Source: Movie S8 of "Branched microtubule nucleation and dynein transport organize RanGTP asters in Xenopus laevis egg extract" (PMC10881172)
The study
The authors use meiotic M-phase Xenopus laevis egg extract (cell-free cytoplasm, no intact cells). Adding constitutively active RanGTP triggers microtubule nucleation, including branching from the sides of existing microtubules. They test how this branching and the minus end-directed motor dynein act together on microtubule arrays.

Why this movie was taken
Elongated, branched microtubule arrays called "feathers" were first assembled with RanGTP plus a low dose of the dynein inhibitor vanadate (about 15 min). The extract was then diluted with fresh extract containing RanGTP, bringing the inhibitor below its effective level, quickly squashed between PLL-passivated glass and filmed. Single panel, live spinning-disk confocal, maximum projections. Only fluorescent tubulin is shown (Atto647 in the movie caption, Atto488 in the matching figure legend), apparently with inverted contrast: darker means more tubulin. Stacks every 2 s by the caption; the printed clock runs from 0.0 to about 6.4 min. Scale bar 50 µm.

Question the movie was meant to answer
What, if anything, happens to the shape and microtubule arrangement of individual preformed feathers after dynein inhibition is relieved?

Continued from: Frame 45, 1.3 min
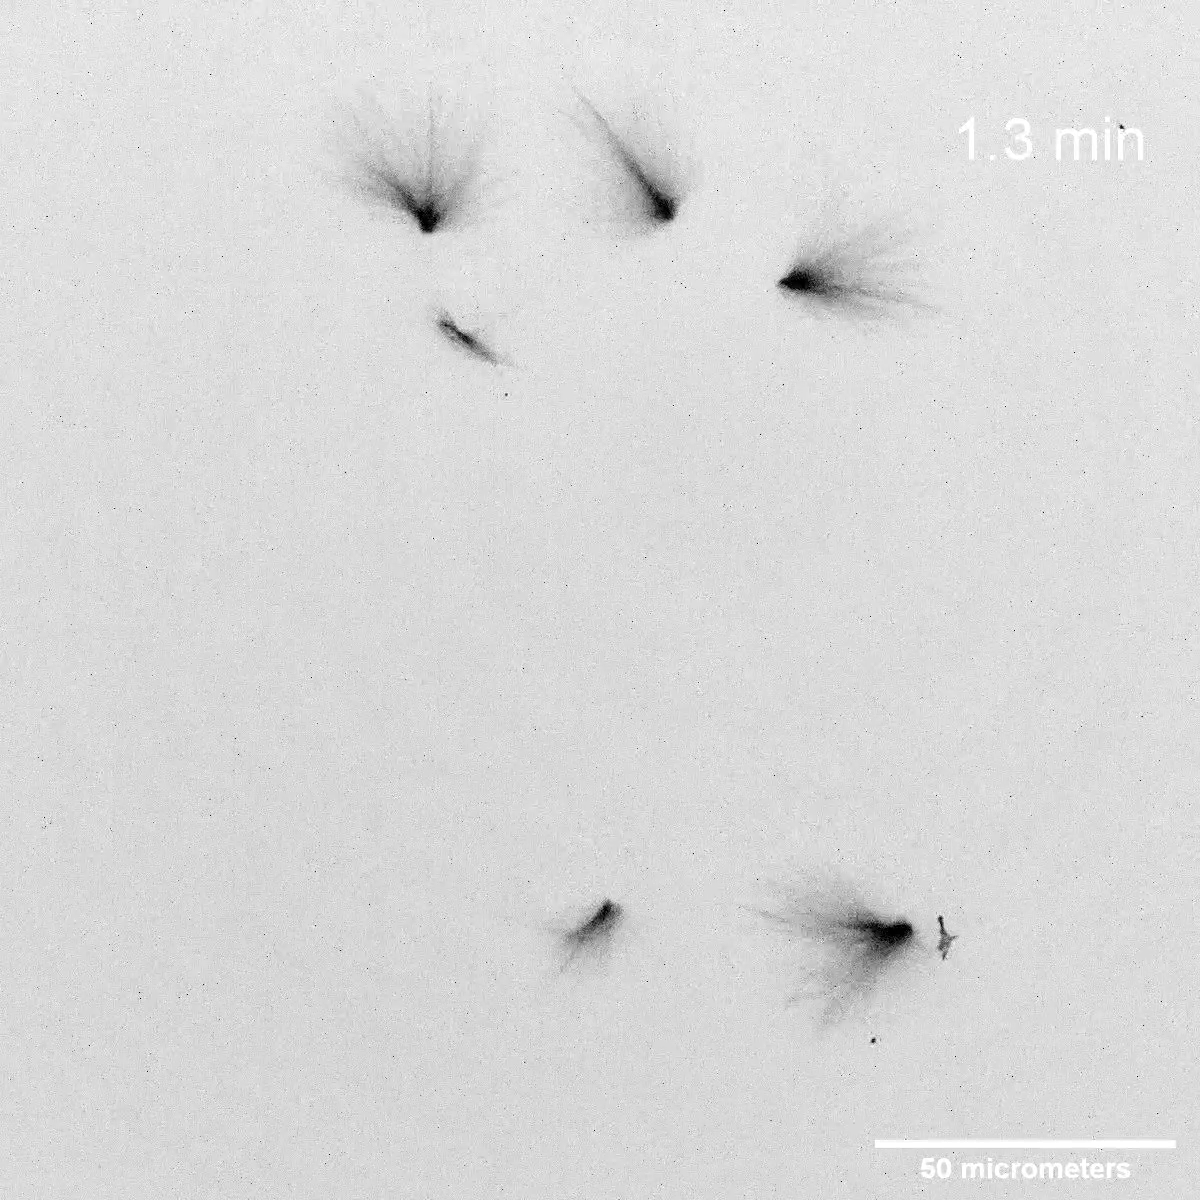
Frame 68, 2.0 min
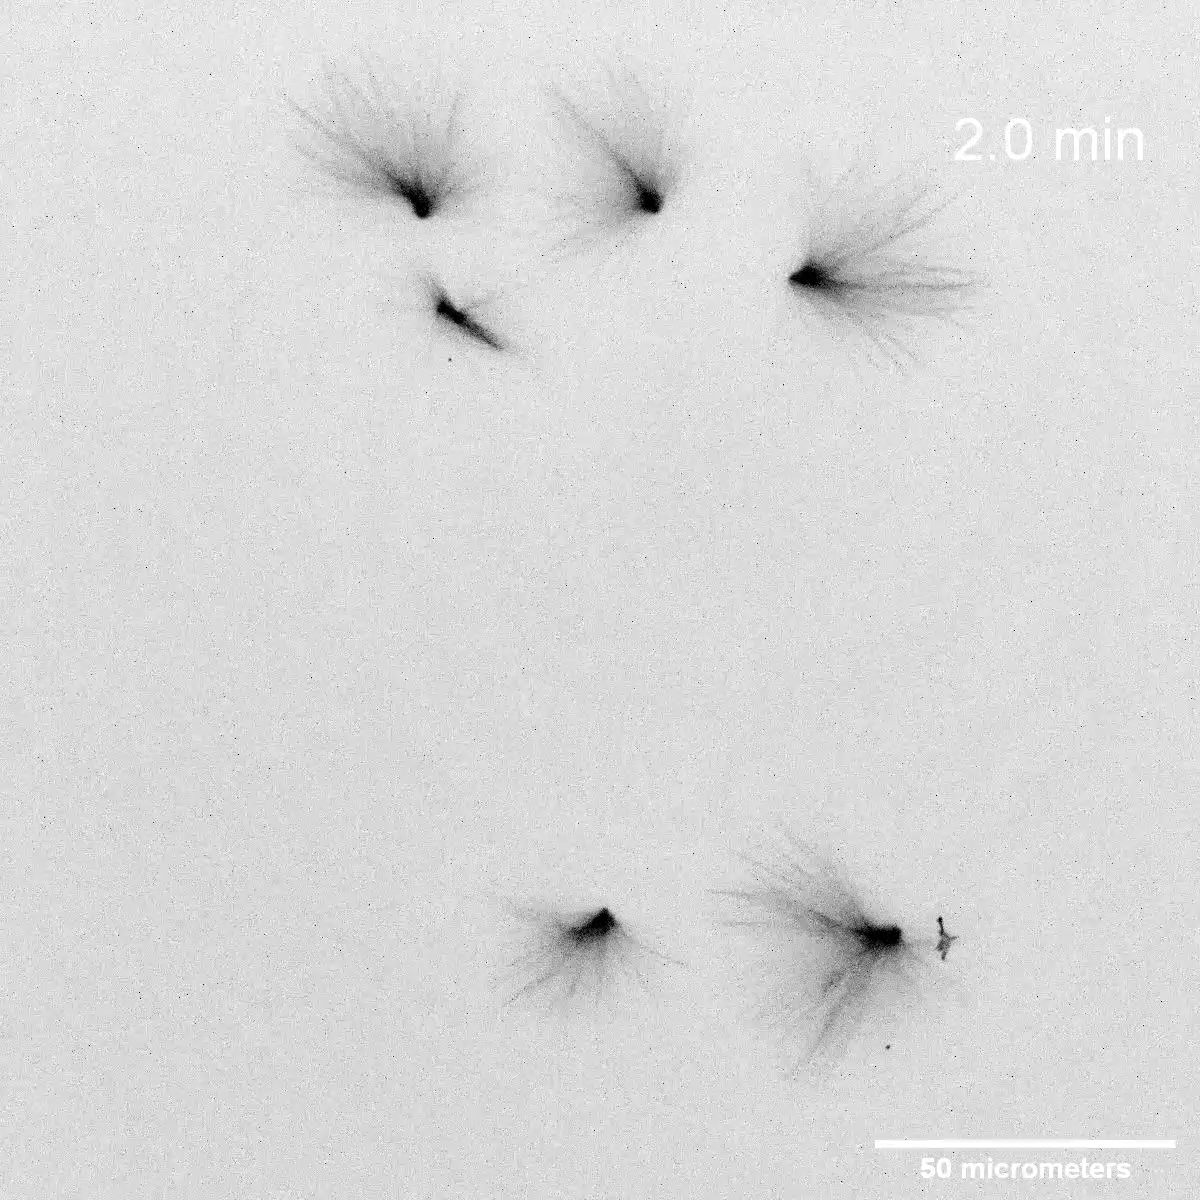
Branching and probable dynein-driven sorting now visibly act together, turning the feathers into broad fans. The clearest case is the lower small feather, which over about 40 s opens from a short bar into a spray of strands around a compact dense end. Branching alone would favour a narrower array. The middle upper feather, long dominated by one shaft, now has strands on both sides, and the large feather's fan begins to reach around its still-blunt end.

The right upper feather's tips extend about 7 µm, or roughly 10 µm/min, within the upper range of single plus-end growth in branched networks (8.3 ± 2.5 µm/min, PMC6519983), so polymerization can explain the added length.

Several dense ends move about 2–3 µm toward their own fans, in different directions. The debris stays put, which rules out field movement but not flow if it is stuck to the glass; the diverging directions are the better evidence against one shared flow. They fit minus ends being drawn inward, although tubulin alone does not show polarity or dynein.

The small central array gains tubulin and a denser end with side strands, so it now looks delayed rather than unable to focus. It moves about 4 µm in the same direction as a nearby free particle, so flow may still carry it.

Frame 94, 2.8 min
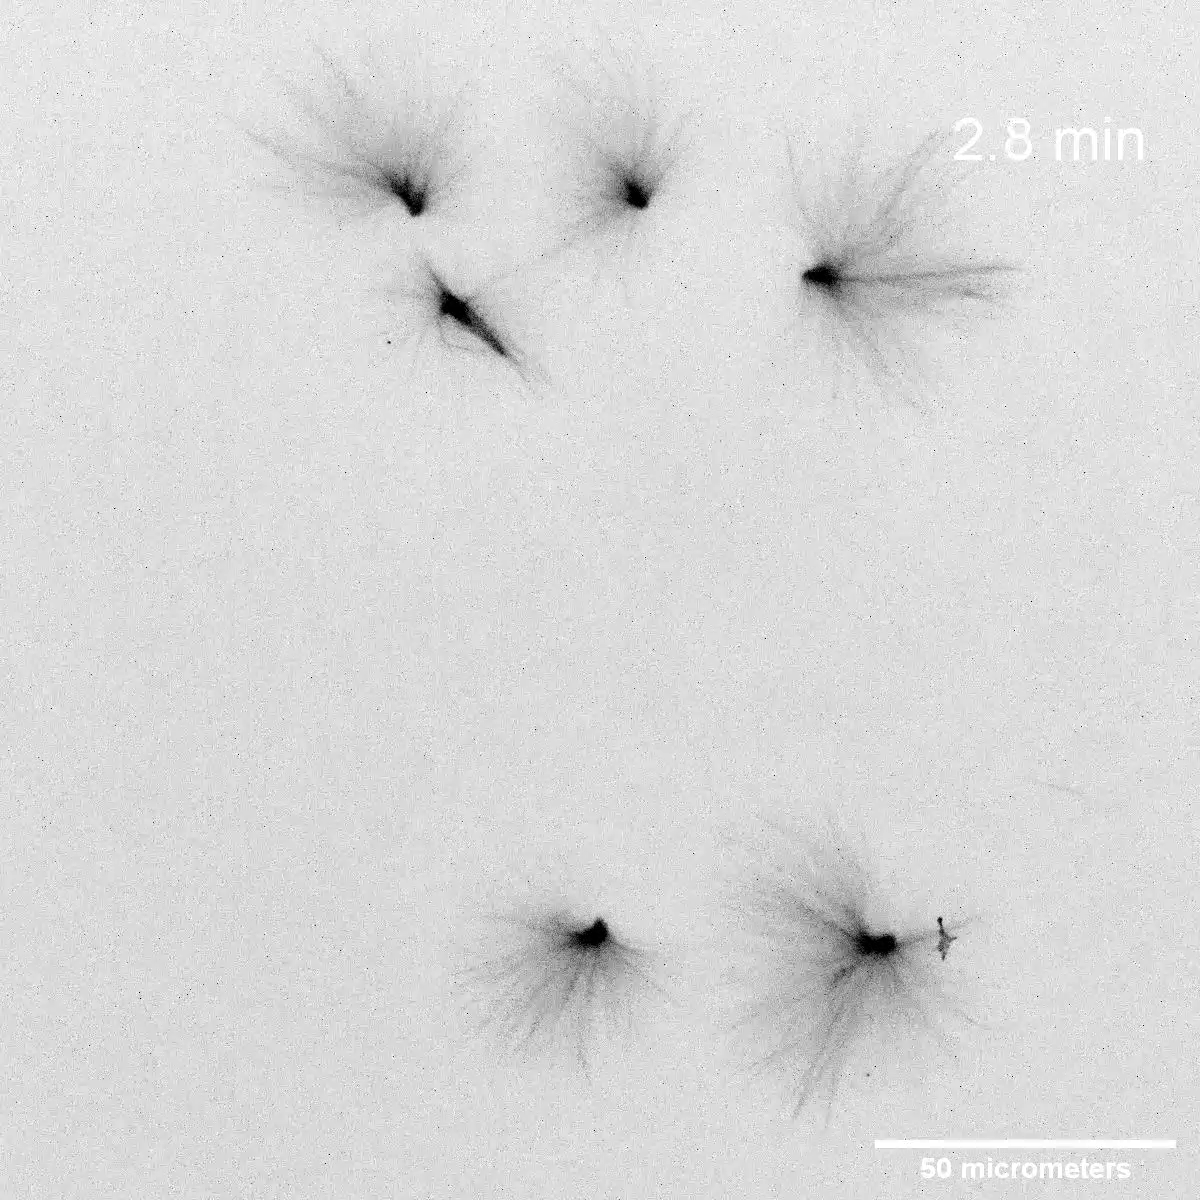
The large feather is becoming aster-like, probably because branching supplies microtubules while dynein keeps their minus ends together. Strands now leave on nearly every side of its dense core, including past the stationary debris, although the core is still a short bar and most microtubules lie on the original side. The lower small feather also gains faint strands behind its focus.

The middle upper feather's dominant shaft has dispersed into an even fan, suggesting that its bundled microtubules splayed apart as well as being joined by new ones. The right upper feather's tips advance about 7 µm, again near the plus-end growth rate.

Several dense ends move another 1.5–2 µm toward their fans. Dynein on cytoplasmic organelles, pulling harder along the longer, denser side, could do this as well as dynein within the array. Passive flow is a weaker explanation here: a free particle beside the small central array drifts more than 5 µm while that array moves only about 1 µm.

The small central array gains mass and side strands but keeps its shaft, so it still lags. A thin strand from the middle upper feather reaches toward it; whether they are crosslinked is unclear.

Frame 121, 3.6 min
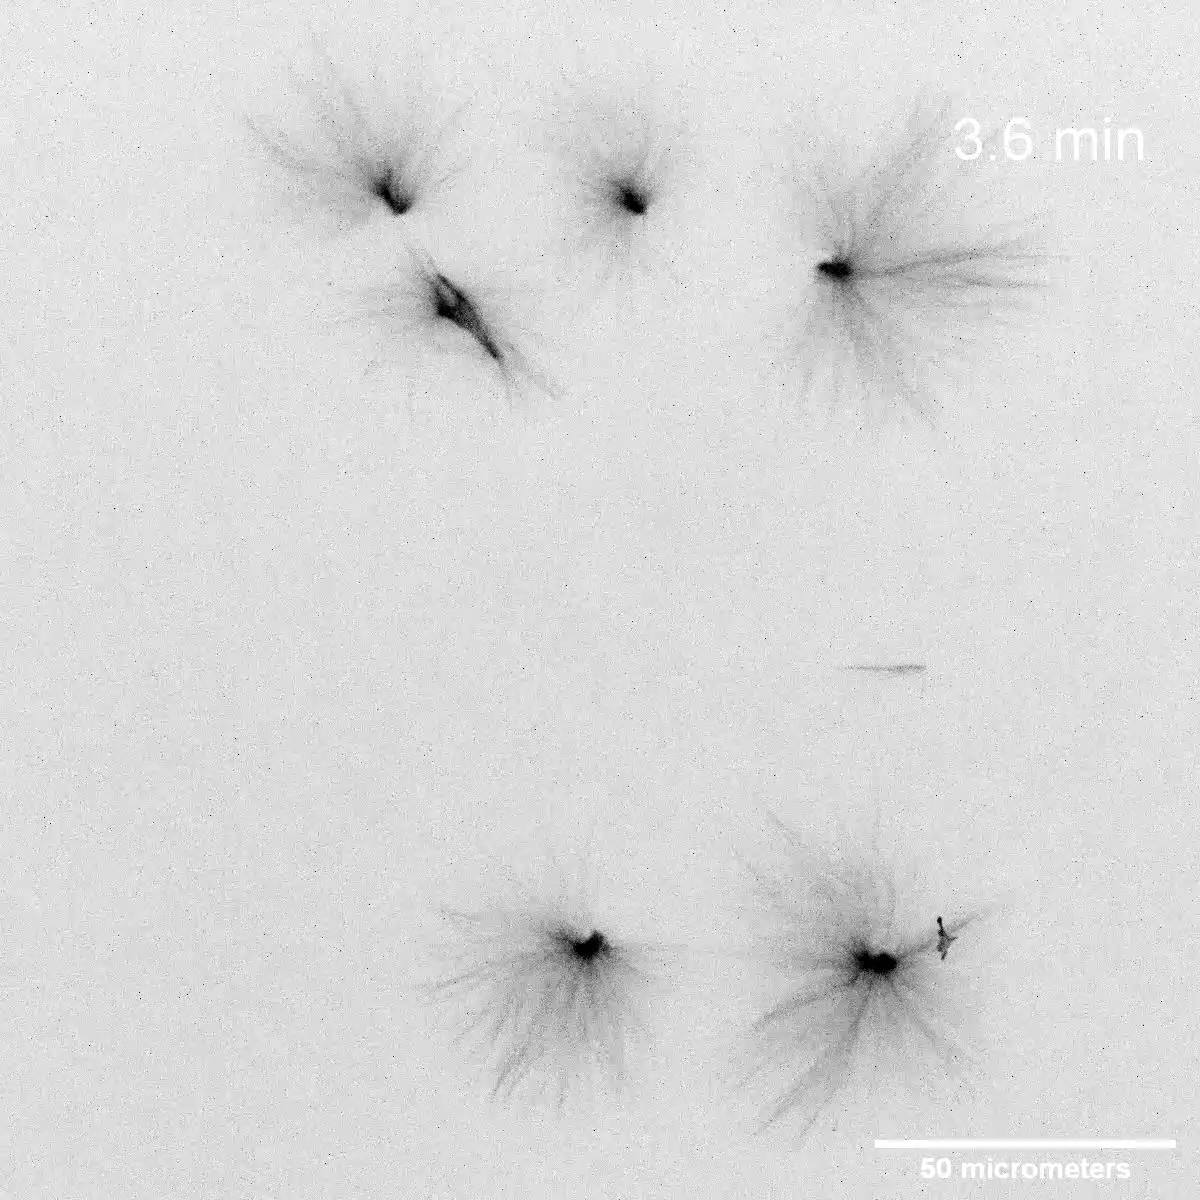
The feathers continue converting toward asters, probably as branching supplies new microtubules while dynein holds their minus ends together. The large feather now radiates almost all round, the lower small feather has more strands behind its focus, and the right upper feather's fan wraps past its dense end. Its tips advance another 7 µm or so, still compatible with plus-end growth.

Most dense ends shift 2–3 µm further into their fans. The middle upper feather, now with strands on its formerly bare side, barely moves. That would fit more balanced pulling once microtubules surround the focus.

Contacts between neighbours are brief. The middle upper feather's strand toward the small central array is no longer visible. Instead a different strand leaves that array's dense end toward the V-shaped array's focus, clearest near 3.3 min and already fainter, and a faint straight thread links the two lower arrays. Tubulin cannot show whether motors crosslink either pair.

The small central array's shaft now opens into two dense bands around a gap. The gap persists this time, suggesting bundles splaying apart rather than blur. A faint narrow bundle drifts in alone and slows, probably carried by local flow, and remains unfanned.

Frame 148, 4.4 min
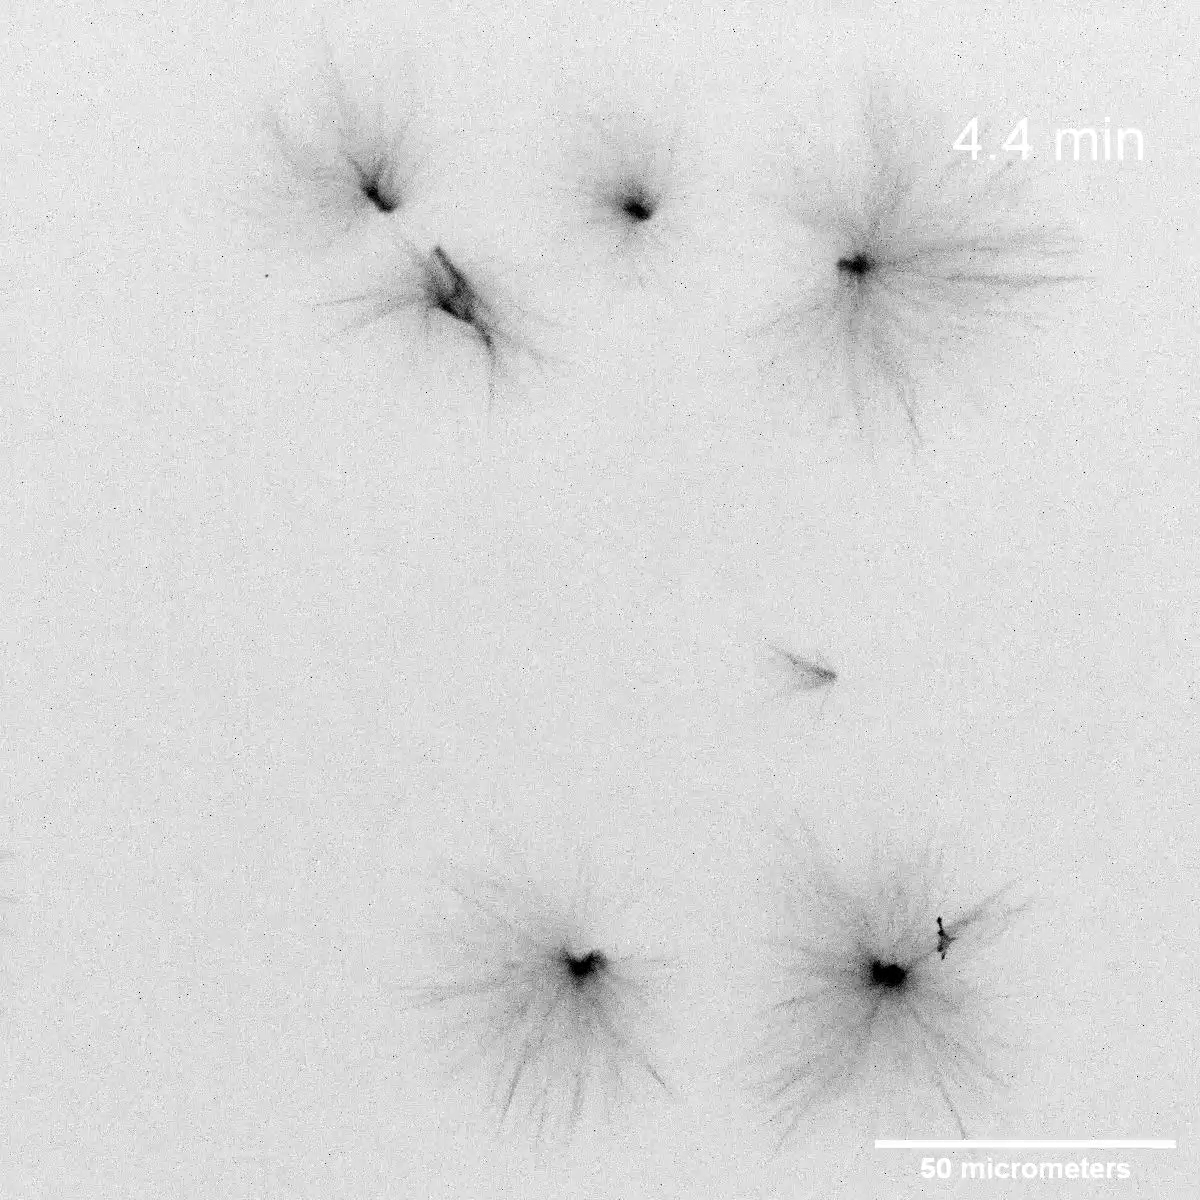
The faint bundle that drifted in unfanned now repeats the feather-to-fan transition. One end gathers into a compact vertex while the other splays into a V of strands. It drifts about 15 µm, but its fan keeps opening as the drift slows, so flow alone is a poor explanation. Dynein focusing the minus ends, with branching adding daughters, fits better.

The older feathers move closer to radial asters. The lower small and right upper feathers have more strands behind their foci, and the large feather is almost radial. The right upper feather's focus advances 3–4 µm into its fan and its far tips about the same, so the fan hardly lengthens here; plus-end growth may be increasingly offset by turnover. The middle upper array is also nearly radial but has lost close to a fifth of its tubulin signal since 2.8 min while its neighbour gained, so its turnover may now outrun assembly.

In the small central array, the two dense bands shift past each other, one moving about 5 µm toward the V-shaped array's focus, while strands spread from both flanks. The faint strand to that focus persists across the gap. Internal sliding or pulling along the strand could explain this. The two lower cores, by contrast, begin to part, from about 47 to 51 µm, as the thread between them thins.

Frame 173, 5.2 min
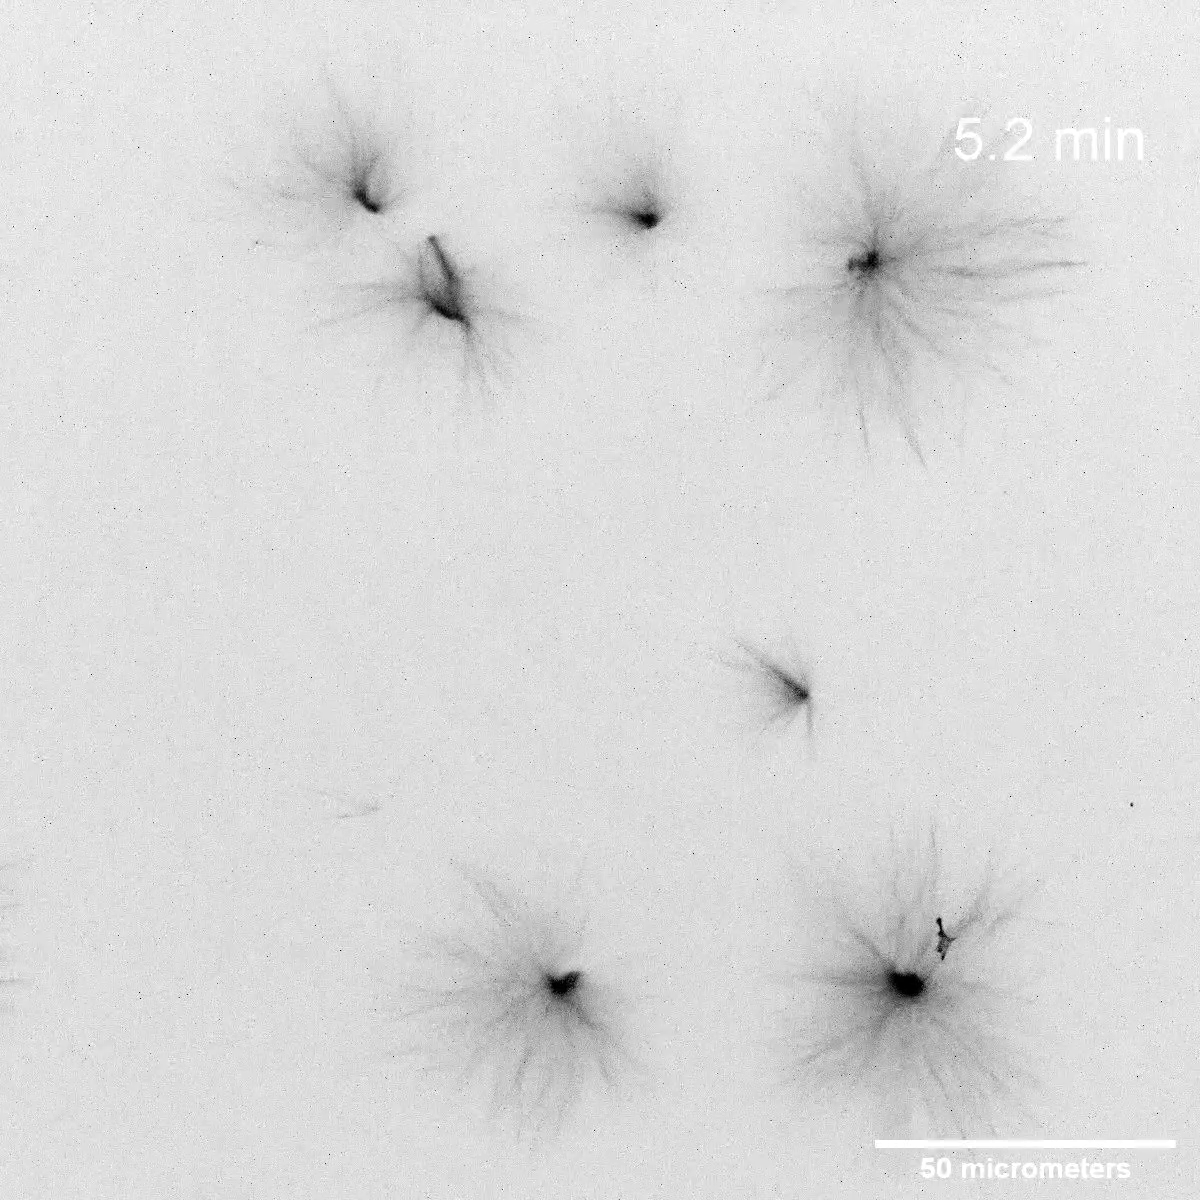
The latecomer bundle gives the clearest view of fan formation: its vertex darkens while its strands multiply, lengthen and spread from roughly 75° to 150°, besides one lateral strand. Branching probably supplies new microtubules and dynein holds their minus ends at the vertex, which also moves about 5 µm toward its own fan.

The small central array is finally focusing. Its two bands now meet at one dense end with strands radiating around it, and its trailing tail has shortened, as expected if dynein gathers minus ends there. One blunt, unfanned stub persists, perhaps bundled microtubules not yet sorted. The strand to the V-shaped array is barely visible, so a lasting crosslink remains doubtful.

The mature fans reorganize or shrink rather than grow. The right upper feather's tips stay put, suggesting growth balanced by turnover, but its core splits into two less dense parts. The middle upper array loses more tubulin, especially from the strands behind its focus, and moves about 2 µm away from its denser fan, so fan asymmetry does not always predict the pull. The V-shaped array's longest strands also shorten. The lower small and large feathers' cores shift about 5 and 3.5 µm in different directions, parting to about 57 µm. A free particle near the large aster drifts the opposite way, so local flow does not simply carry it.

